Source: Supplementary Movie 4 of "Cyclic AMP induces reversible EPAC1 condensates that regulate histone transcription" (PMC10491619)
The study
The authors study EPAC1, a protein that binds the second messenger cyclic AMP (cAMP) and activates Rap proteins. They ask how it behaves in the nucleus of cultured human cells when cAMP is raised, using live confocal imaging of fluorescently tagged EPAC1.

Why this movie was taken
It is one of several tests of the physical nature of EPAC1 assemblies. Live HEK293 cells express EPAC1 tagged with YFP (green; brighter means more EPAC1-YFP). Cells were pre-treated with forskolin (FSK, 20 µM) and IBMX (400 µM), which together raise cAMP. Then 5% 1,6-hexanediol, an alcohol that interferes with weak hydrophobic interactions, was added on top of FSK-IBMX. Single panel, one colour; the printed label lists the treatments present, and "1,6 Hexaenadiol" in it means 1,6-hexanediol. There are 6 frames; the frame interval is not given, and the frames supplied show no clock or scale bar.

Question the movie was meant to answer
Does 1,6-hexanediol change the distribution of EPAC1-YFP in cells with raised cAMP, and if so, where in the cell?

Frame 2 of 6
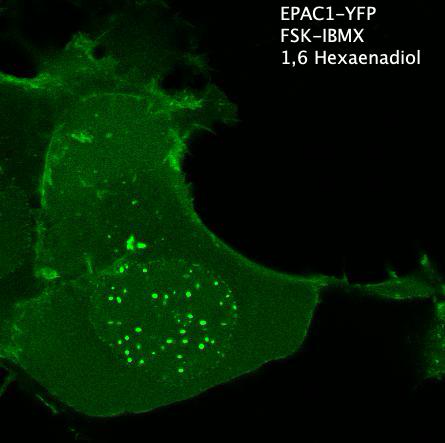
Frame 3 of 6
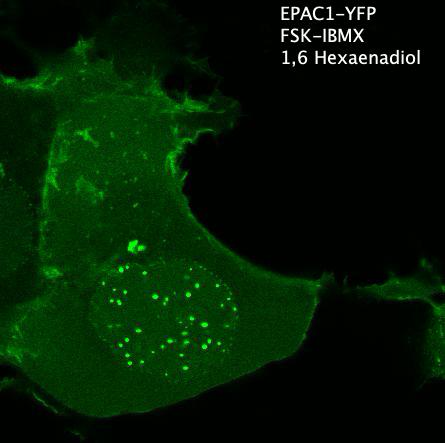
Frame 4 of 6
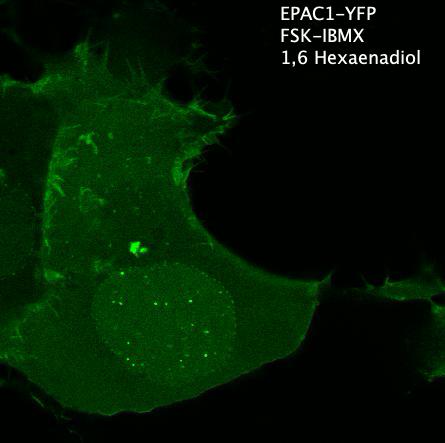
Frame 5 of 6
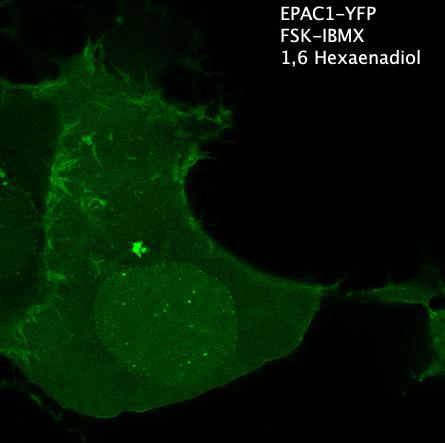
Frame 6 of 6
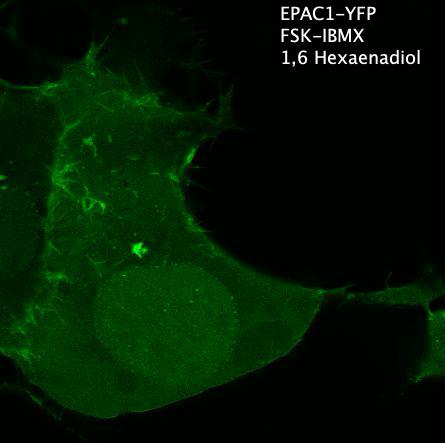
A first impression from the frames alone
Nuclear EPAC1 puncta persist, then dissolve abruptly in place, leaving a short tail of pinpoints. Frames: puncta stay round and in the same constellation through frame 3. By frame 4 most are gone, and the survivors are pinpoints, mostly where the brightest puncta stood. Only a few very faint ones remain in frame 6. The nucleoplasm brightens and evens out, with no visible fusion or migration. Knowledge: condensates relying on weak hydrophobic contacts often dissolve in hexanediol. Inference: loss in order of size with a sharp onset fits crossing a solubility threshold, with large droplets emptying last, better than slow erosion of a solid. Alcohol arriving between frames 3 and 4 would look similar.

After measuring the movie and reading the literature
EPAC1 nuclear droplets fade in place under hexanediol
In the one cell filmed, after an alcohol that weakens protein stickiness is added, the bright EPAC1 droplets in the nucleus dim slightly for two frames, lose most of their material in one frame step, and leave only specks, mostly where brighter droplets stood.

The key control tests cannot be run: there is no vehicle, no second hexanediol, no dose series and no timing dye, and only one cell is filmed. What follows is about that cell.

When cAMP is high, EPAC1-YFP gathers into bright dots in the nucleus. The movie asks whether 1,6-hexanediol, which weakens loose hydrophobic contacts, disperses them. It does, and the first reader described the event correctly. The dots keep their constellation for three frames while dimming about 10% per step, then lose 79% of their summed signal between frames 3 and 4. Of 50 dots in frame 3, 24 have a partner in the same place in frame 4, against 6.5 by chance. Remnants are smaller and dimmer, and the nucleoplasm brightens by roughly what the dots lost. Cell edges stay sharp, though a cytoplasmic aggregate dims by 29%, so minor bleaching or drift is possible.

The interpretation is only partly supported. The reader argued that loss in order of size shows droplets crossing a solubility threshold. Survivors were brighter beforehand (AUC 0.77). But measuring every starting position, including undetected ones, gives remaining fractions of 16-33% with no trend across size, and a uniform-loss model with a detection limit predicts the survivor bias. One test speaks the other way: with size taken independently from frame 2, brighter dots kept slightly more at frame 4 (rho 0.37-0.40, p=0.02), but not at frame 5. A modest size effect is therefore possible, and constant-radius shrinkage fits as well as proportional loss. None of this separates a threshold from erosion. The lag could simply be slow arrival of the alcohol.

A fall in cAMP is unlikely: peripheral EPAC1 stays high here, while it drops on rinsing in Movie 2. Movie 2 also shows that washout makes dots fade to pinpoints in two measured cells, so the look is not specific to hexanediol. With the stimulus kept on, Movies 5 and 6 show no such loss.

The paper already reports this dispersal and shows the same cell in Fig 2c, partly cleared at 15 min and diffuse at 25 min. It says 'rapidly', though other nuclear foci were lost within 1-5 min in other studies; what its times count from is not stated in what I read. The authors say hexanediol sensitivity is not diagnostic.

Conclusion: an expected, published dissolution with an ambiguous unplotted detail. Fast imaging with a co-delivered dye, doses and a vehicle would settle it.

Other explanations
1. Late or slow arrival of alcohol. For: no clock or dye; Methods say only that treatments were on stage in an open chamber or as pre-treatment; a 10% decline per step already in frames 1-3. Against: labelled present from frame 2. Contributor to the lag, about 55%.
2. Sharp solubility threshold. For: the 79% step after two 10% steps; quick FRAP recovery in the paper. Against: five time steps with unknown interval cannot show it. About 30%.
3. Surface-limited shrinkage, small first. For: constant radius decrement fits as well as proportional loss (RSS 2.66e6 against 2.80e6; constant R-squared 3.39e6, constant amount 5.03e6), and the frame-2 size test. Against: quartiles show no trend. About 35%; can coexist with 1 or 2.
4. Fall in cAMP by dilution. For: washout looks similar (remaining fraction 0.59 and 0.35 in 2 cells, no size dependence). Against: alcohol was added in FSK-IBMX solution, and peripheral EPAC1 stays high, p98/median 1.90 to 2.21 over frames 1-6, while in Movie 2 the same kind of ratio drops on rinse from 2.15 to 1.59 and 1.48 (a crude proxy, shape changes affect it). About 5%.
5. Focus or bleaching alone. For: the aggregate's 29% fall. Against: steady edges and brighter nucleoplasm. About 3%.

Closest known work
Nearest: PMC10491619 (source, opened): same cell, same dissolution; what is left as new is only the per-punctum accounting, which is ambiguous. PMC8597291 (opened, hexanediol passages): Med1 foci invisible in most cells after 1 min hexanediol, back after withdrawal; other protein. PMC8369800 (opened, passages): 1.5% hexanediol, puncta still distinct at 1 min, fewer at 2-5 min, re-aggregation at 10-30 min; population counts in fixed cells, and itself an onset lag. PMC6994494 (opened, passages): 5%, 5 min, liquid ataxin-1 bodies sensitive, arsenite-treated resistant. PMC7898662 (opened, passages): 5% or more freezes chromatin, a caution. PMC11335207 (opened, passages): EPAC1-EYFP nuclear condensates on heat shock; no hexanediol kinetics in passages read. PMC9297610, PMC7948595: abstracts only. Seven searches gave no size-resolved hexanediol kinetics for EPAC1; a limited search.

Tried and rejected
Size order as proof of a threshold: rejected, since a detection limit reproduces it and erosion would also give it. My own claim of strict size-independence: weakened, since independent frame-2 size gives rho 0.37-0.40, p=0.02 at frame 4. Telling shrinkage laws apart: tie. Spatial front of alcohol: none (p=0.45, 0.88). Bleaching or defocus alone: not supported, though the aggregate dims 29%. Loss of cAMP: peripheral signal argues against. Frame interval from Fig 2c: approximate only. Movie 1 automatic count (101 to 77 on rinse) is contaminated by membrane, so judged by eye. A first tracking script failed at the image border and was rerun. Movie 2 boxes include some cytoplasm and the cells move. Vehicle, 2,5-hexanediol, dose and timed delivery: no movie exists.

